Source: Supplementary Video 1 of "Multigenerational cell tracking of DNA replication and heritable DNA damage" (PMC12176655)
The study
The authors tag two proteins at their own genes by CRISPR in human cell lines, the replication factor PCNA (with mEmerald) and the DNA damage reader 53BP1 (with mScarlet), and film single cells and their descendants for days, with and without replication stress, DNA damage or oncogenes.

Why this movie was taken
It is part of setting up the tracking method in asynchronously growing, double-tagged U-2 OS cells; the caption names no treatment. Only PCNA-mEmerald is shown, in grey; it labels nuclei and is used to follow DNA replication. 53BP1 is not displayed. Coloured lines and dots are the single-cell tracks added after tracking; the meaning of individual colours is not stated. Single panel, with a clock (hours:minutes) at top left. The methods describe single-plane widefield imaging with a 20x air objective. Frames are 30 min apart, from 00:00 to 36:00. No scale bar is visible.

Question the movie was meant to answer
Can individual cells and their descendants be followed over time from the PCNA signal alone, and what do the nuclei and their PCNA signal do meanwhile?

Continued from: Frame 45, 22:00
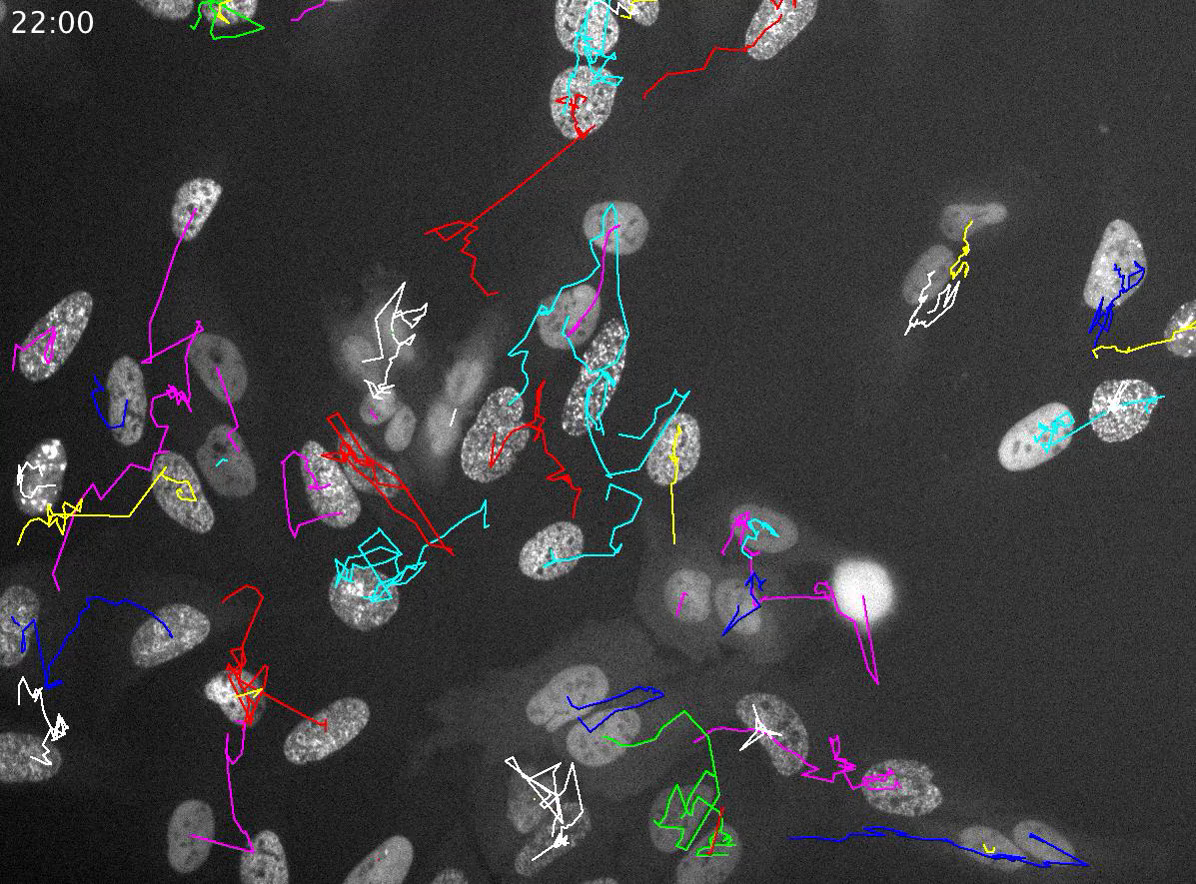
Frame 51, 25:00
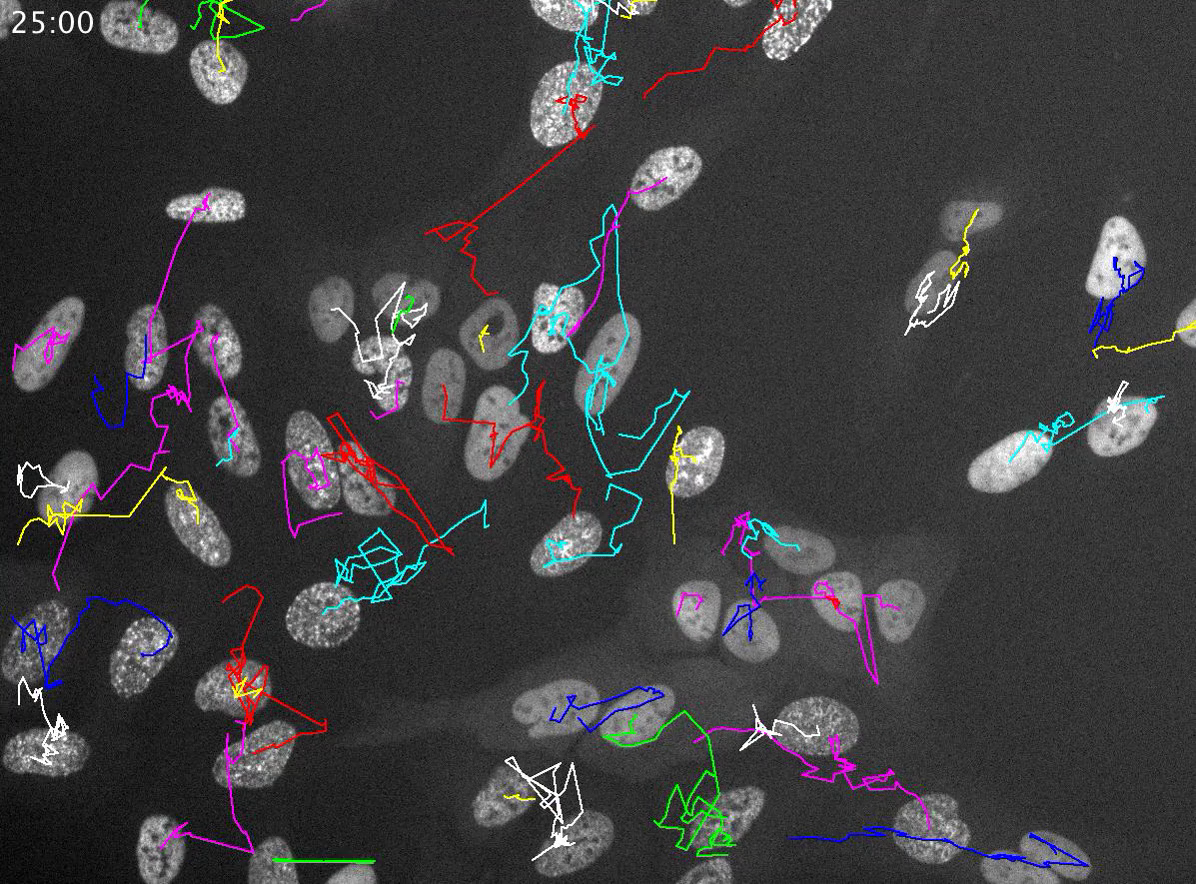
The mitotic wave ebbs, and the population shifts towards finishing or starting S phase. Four nuclei reach G2 one after another. In the left-hand nucleus, large late-S foci vanish between 22:00 and 22:30. An elongated central nucleus follows by 23:30, its neighbour by 24:30 and the far-left granular nucleus by 25:00. Each nucleus keeps bright, smooth PCNA, so clamps are probably unloaded (by ATAD5 in other work) rather than destroyed.

Meanwhile, two probable sister pairs, one on the left and one at the upper centre, turn from smooth to granular, each pair entering S at nearly the same time.

The delayed bright sister divides by 22:30 and has re-formed nuclei by 23:00. Its daughters and their cousins are smooth, and their cytoplasmic haze fades as PCNA is probably re-imported.

The nuclei in PCNA-rich cytoplasm move apart but remain smooth 13 h after division, supporting a G1 delay without settling whether they share one cell. The dim right-hand pair also stays unchanged.

A straight track segment at the lower edge probably marks another identity jump.

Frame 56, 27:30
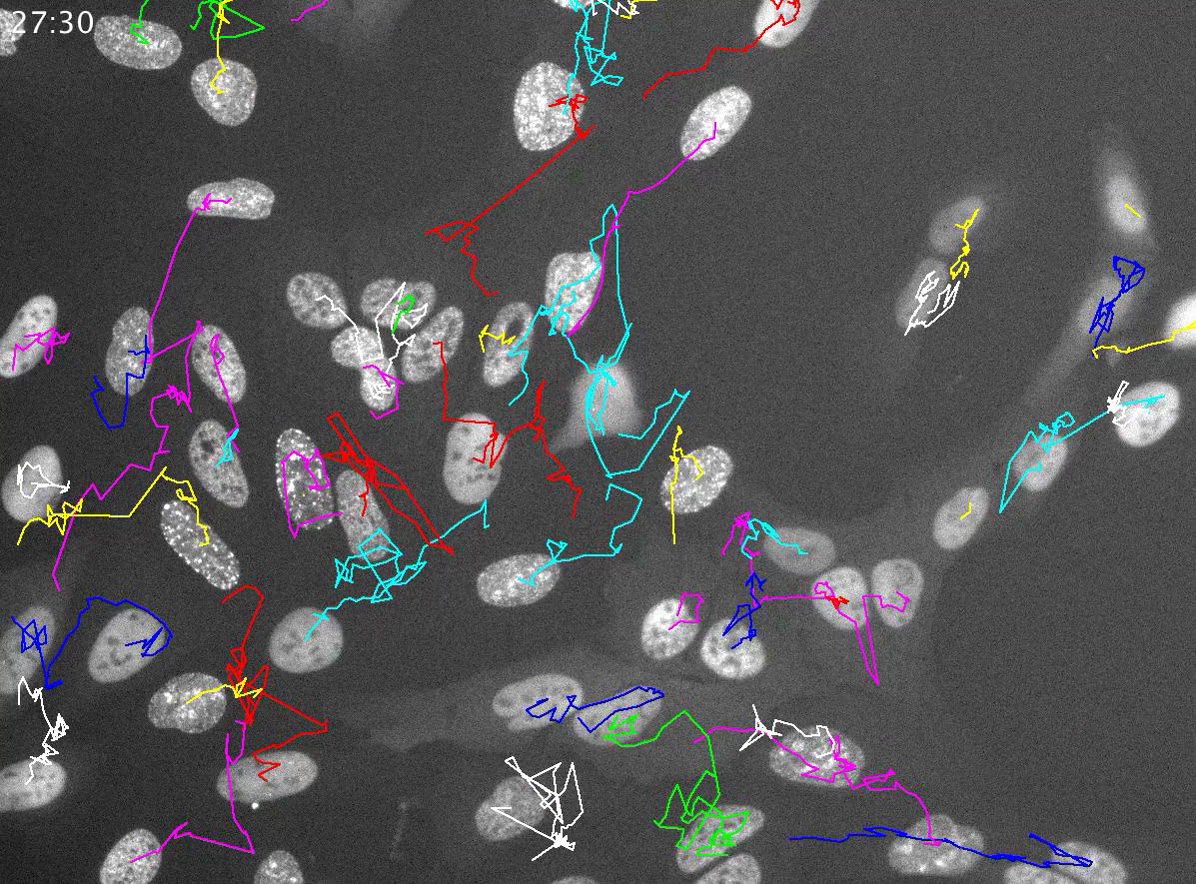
Cells at the centre of the colony now commit to a new S phase one after another, while older G2 cells divide. A smooth central nucleus turns granular by 26:00, and its ring-shaped neighbour and two nuclei above the crowded cluster follow by about 27:00. One daughter of the bright sister that divided first also turns granular and brighter at 27:00, after a G1 of about 6.5 h; the delayed sister's daughters stay smooth. Origin firing is therefore staggered even among close neighbours and cousins.

Other cells leave S phase. In the nucleus below the cluster, foci coarsen at 25:30, dwindle to a few at 26:00 and are gone by 26:30. At least two granular nuclei on the left also become smooth.

On the right, one bright cell rounds by 25:30 and has separated daughters with re-formed nuclei by 26:00. Another rounds at 26:30, and its daughters pull apart along stretched cytoplasm, probably by migrating in opposite directions. The elongated central nucleus in G2 since 23:30 releases PCNA by 27:30, another G2 of about 4 h.

The nuclei in PCNA-rich cytoplasm remain smooth, now over 15 h after division, making prolonged G1 or quiescence likelier. Both right-hand divisions give daughters fresh tracks alongside the parental ones.

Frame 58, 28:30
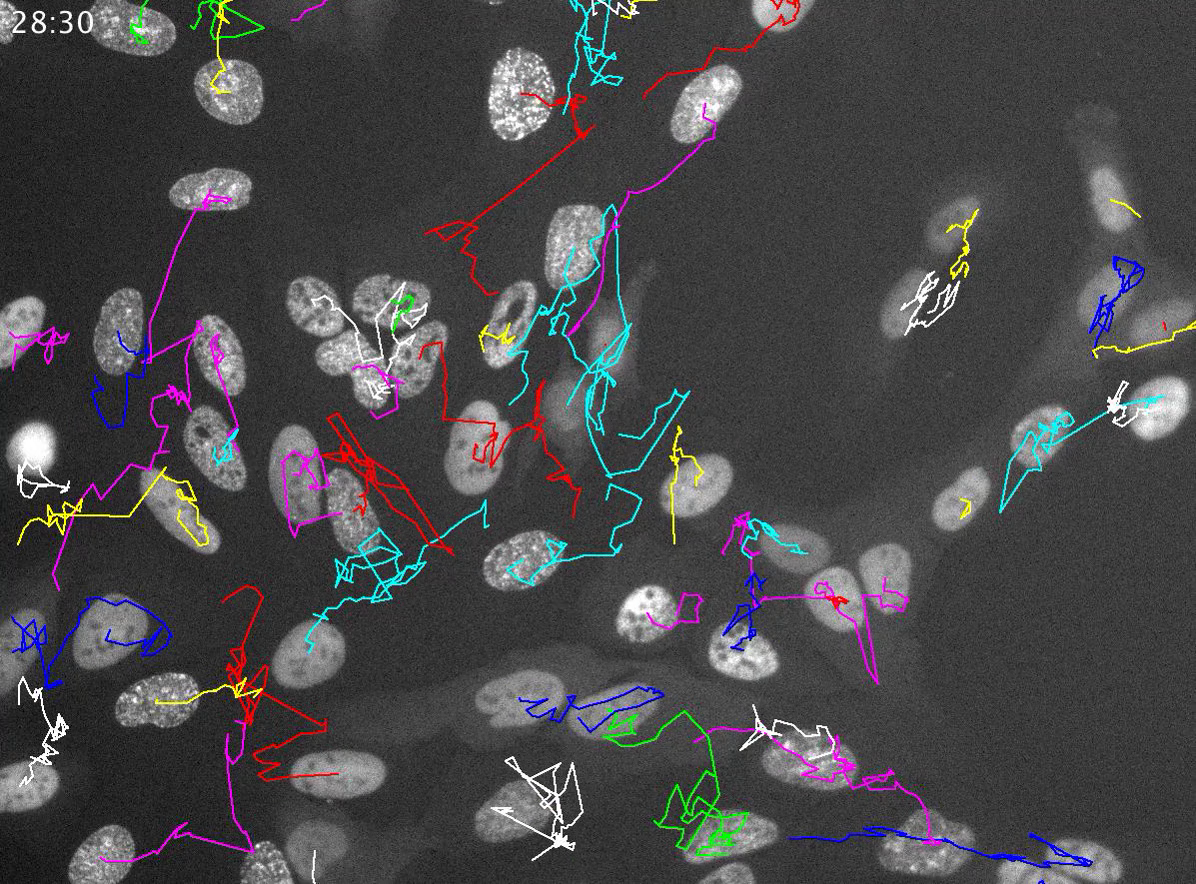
Three cells complete S phase almost together, and the change is abrupt. Two neighbouring left-hand nuclei are packed with bright late-S foci at 27:30, keep only a few at 28:00 and are smooth by 28:30. A nucleus right of centre goes from granular to a few large foci to smooth in the same hour. The last late-replicating domains, probably heterochromatin, seem to finish within tens of minutes, with clamp unloading close behind. The large upper nucleus instead gathers its PCNA into coarser foci, consistent with progress through S phase.

Both daughters of the bright sister that divided first are now bright and granular, the second entering S about 7 h after birth and within an hour of the first. The delayed sister's daughters remain smooth.

The central cell that released PCNA at 27:30 rounds by 28:00. By 28:30 it has two dim nuclei in stretched cells, so envelope opening to re-formation takes about an hour. On the far left, a smooth nucleus becomes a compact, very bright round cell by 28:30, probably entering mitosis.

The nuclei in PCNA-rich cytoplasm remain smooth, strengthening the case for G1 arrest or quiescence.

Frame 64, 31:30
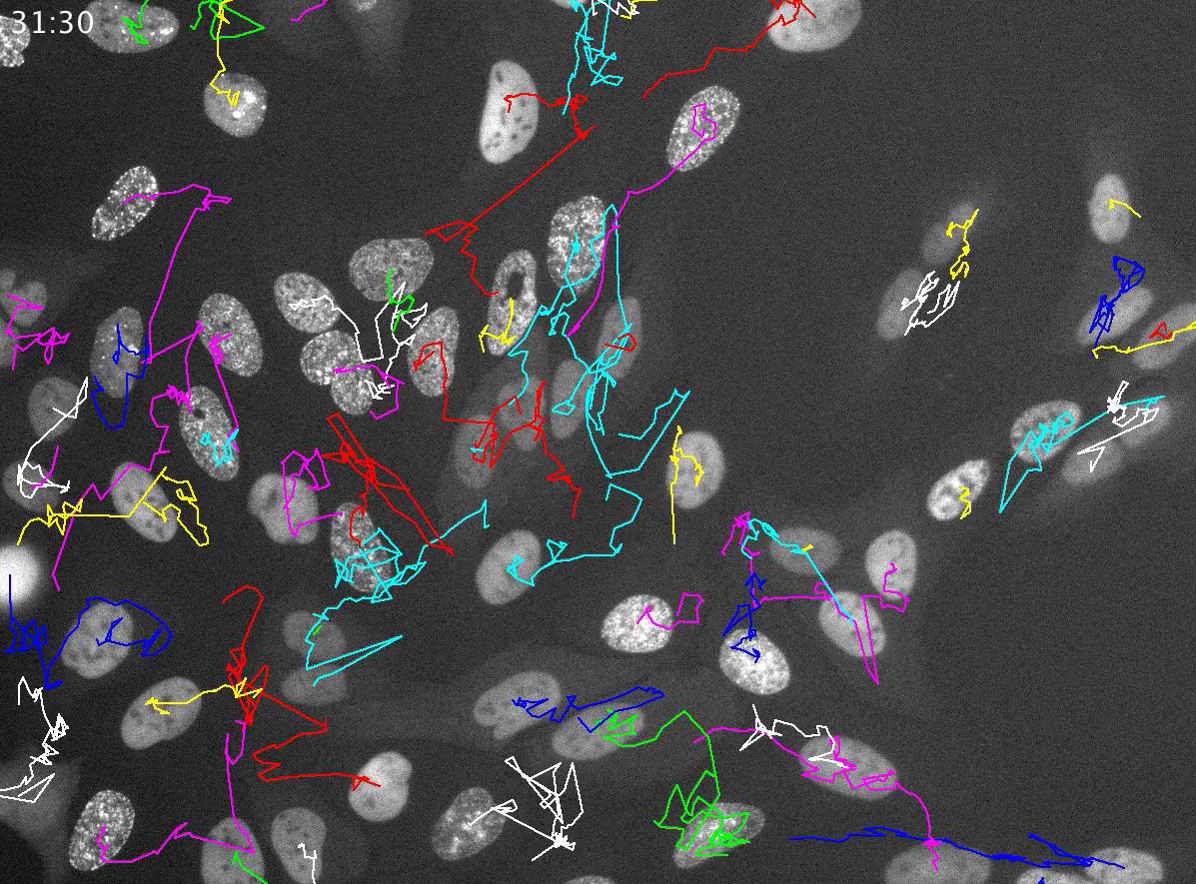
A second burst of mitoses sweeps through the G2 cells as more neighbours finish S phase. The bright round cell on the far left splits by 29:30 into dim nuclei, confirming mitosis. At least three others follow: a smooth nucleus below the left-hand cluster rounds by 30:00, separates by 30:30 and has re-formed nuclei by 31:00; a central cell releases PCNA by 29:30 and splits by 30:30; the bright right-hand cell divides around 30:00. Three more pass through mitosis along the left edge: the uppermost rounds by 30:00 and has dim, lobed nuclei by 31:30, the lowest rounds by 31:00, and the middle one is round with PCNA throughout by 31:30.

One lower-left nucleus shows the end of replication in full: granular PCNA coarsens into intense foci at 29:30, shrinks to a few large spots at 30:00, and is smooth by 31:00. The large upper nucleus becomes smooth by 29:30, soon after its foci coarsened, probably entering G2.

The nuclei in PCNA-rich cytoplasm remain smooth 19 h after division. New tracks appear on several daughters, preserving some lineages through division.

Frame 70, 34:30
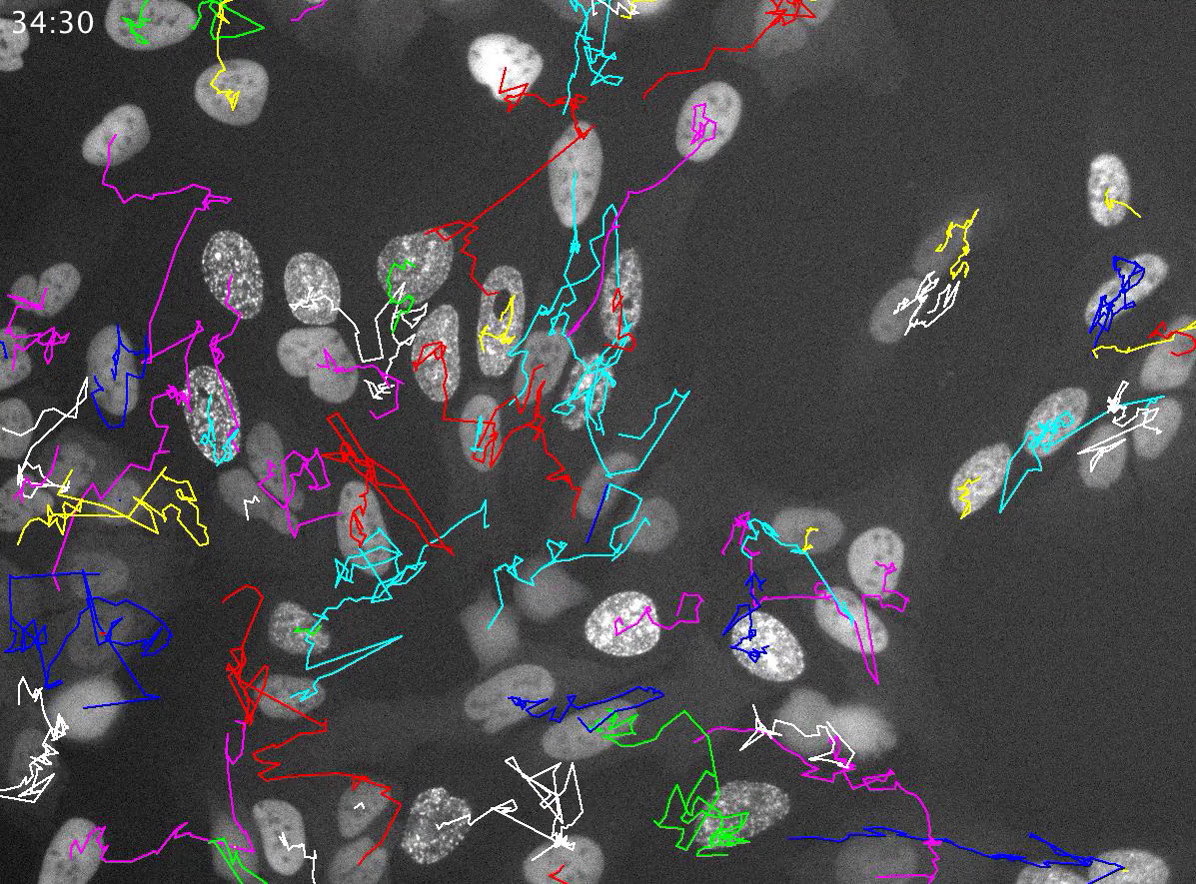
Mitosis and the end of S phase both sweep through the colony. Seven or more cells divide: the smooth nucleus left of the central cluster releases PCNA by 32:00, splits by 32:30 and has re-formed nuclei by 33:00. Near the lower right, PCNA fills a still-elongated cell at 34:00, and two bodies are visible by 34:30, so division can quickly follow envelope opening.

At least six nuclei empty their replication foci, probably entering G2. In one, granular PCNA coarsens by 33:00, fades at 33:30 and is smooth by 34:00. Two touching nuclei in the central cluster become smooth together by 33:00, perhaps as synchronized sisters.

One daughter separated at 30:30 is granular by 34:30, another G1 of roughly 4 h, while its sister remains smoother. The nuclei in PCNA-rich cytoplasm stay smooth 22 h after division, so arrest still fits.

One left-hand track loses its dividing cell's dim daughters and jumps to a neighbour by 33:30; that neighbour then releases its PCNA by 34:30.

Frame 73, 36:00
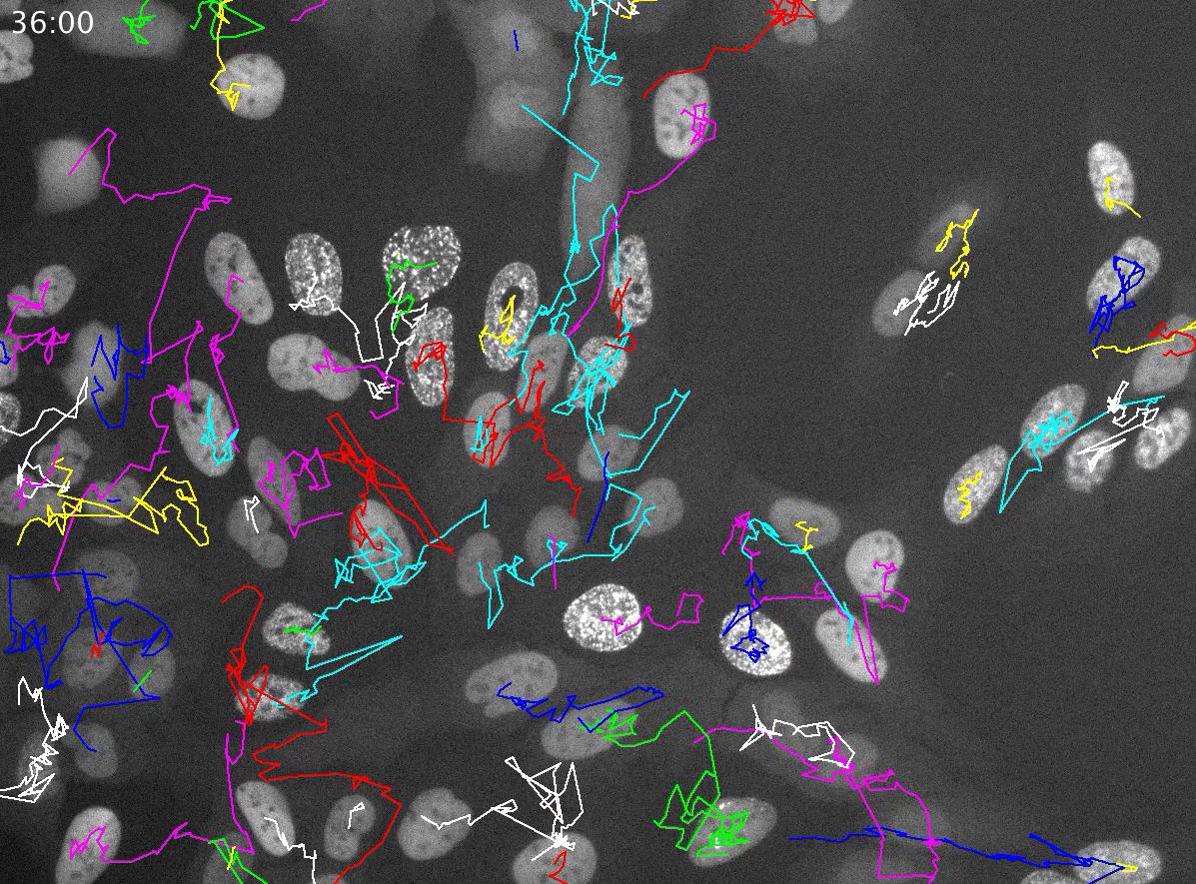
Cells are still finishing S phase, dividing and starting new rounds of replication as the movie ends. Two left-hand nuclei, one above the other, concentrate their PCNA into a few late-S foci by 35:00 to 35:30 and are smooth by 36:00; a lower nucleus is smooth by 35:30. The large granular nucleus above the central cluster instead resolves into discrete bright foci, suggesting progress through S phase.

The very bright upper cell completes division quickly: round by 35:00, split by 35:30, and by 36:00 flattened with PCNA still widespread in its cytoplasm. Its elongated neighbour releases PCNA by 36:00, as does a cell at upper left. Two adjacent right-hand nuclei turn granular about half an hour apart, probably sisters entering S.

The nuclei in PCNA-rich cytoplasm stay smooth 24 h after division, as does the dim right-hand pair, so cycling and apparently arrested cells coexist. PCNA thus reports replication and division well, but the elongated cell's track jumps to a neighbour's daughter at mitosis, so lineages still need checking.

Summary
PCNA is loaded at replication forks as cells copy DNA, unloaded when S phase ends, and released through the cell when the nuclear envelope opens. At 00:00 the U-2 OS cells are spread through the cycle; by 36:00 the field holds roughly two and a half times as many nuclei (about 32 at first, some 75 to 90 at the end), through divisions and perhaps some immigration. Smooth nuclei turn granular as S phase starts. The foci later coarsen into a few large spots and vanish within about 30 to 60 min, probably as clamps unload from the last-replicated domains. After G2, PCNA floods the cell, often before it rounds, and daughters usually rebuild nuclei within about an hour.

In cells that could be followed, G1 lasted about 4 to 7 h, S phase about 12 h (the bright pair, 03:30 to 16:00) and G2 about 3 to 6 h. Mitoses cluster around 18:00 to 22:00 and 27:30 to 34:30. Meanwhile, a few nuclei stay smooth for a day or more.

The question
The movie answers the question partly. PCNA alone marks nearly every interphase nucleus and shows replication, its end and division: late-S foci disperse by 07:00 in a cell that divides by 10:30, and three nuclei finish S phase between 27:30 and 28:30. Some lineages survive mitosis, as after the bright cell's division by 20:30, when one daughter keeps the track and the other starts a new one. Other tracks jump to neighbours, as at 10:30, 33:30 and 36:00, usually where cells crowd or PCNA spreads at mitosis. G1 and G2 look alike without a division history, and widefield imaging limits S-phase substaging.

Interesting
First, the bright sisters' families diverge. The earlier divider's daughters enter S 6.5 to 7 h after birth and are still granular at 36:00, while the delayed sister's remain smooth over 13 h after birth. Their mothers' G2 phases differed by only about an hour. In RPE1 cells, S-phase damage raises p21 in the mother's G2 and the daughters' G1, sisters match, but G2 length alone does not predict G1 length (PMC5364389). Inherited damage therefore fits, but the longer G2 is weak evidence for it. Confidence is low to moderate (one family). Test: score maternal 53BP1 foci and daughter p21 or CDK2 activity across many lineages.

Second, the two nuclei in PCNA-rich cytoplasm stay smooth for 24 h after division while their nuclear PCNA dims by roughly a third, suggesting arrest after failed cytokinesis; endogenous PCNA also falls when non-transformed cells leave the cycle (PMC5464964), though bleaching may contribute. Prolonged smoothness is fairly certain; a shared cytoplasm is not. Test: add a membrane marker, stain p21, and deplete p53 or LATS kinases.

Third, the compact cell at 00:00 respreads undivided, and its probable nucleus stays smooth to the end. Slippage from prolonged mitosis is possible, but the 53BP1–USP28–p53 mitotic timer is an unlikely cause of arrest, because U-2 OS cells rarely arrest after 4 h mitotic delays (PMC12316910). DNA damage, or a rounded interphase cell that was already quiescent, would also fit. Confidence is low, because its track was lost and its history before filming is unknown. Test: image H2B with PCNA to see whether chromosomes condense, and score 53BP1 foci and p21 after respreading.

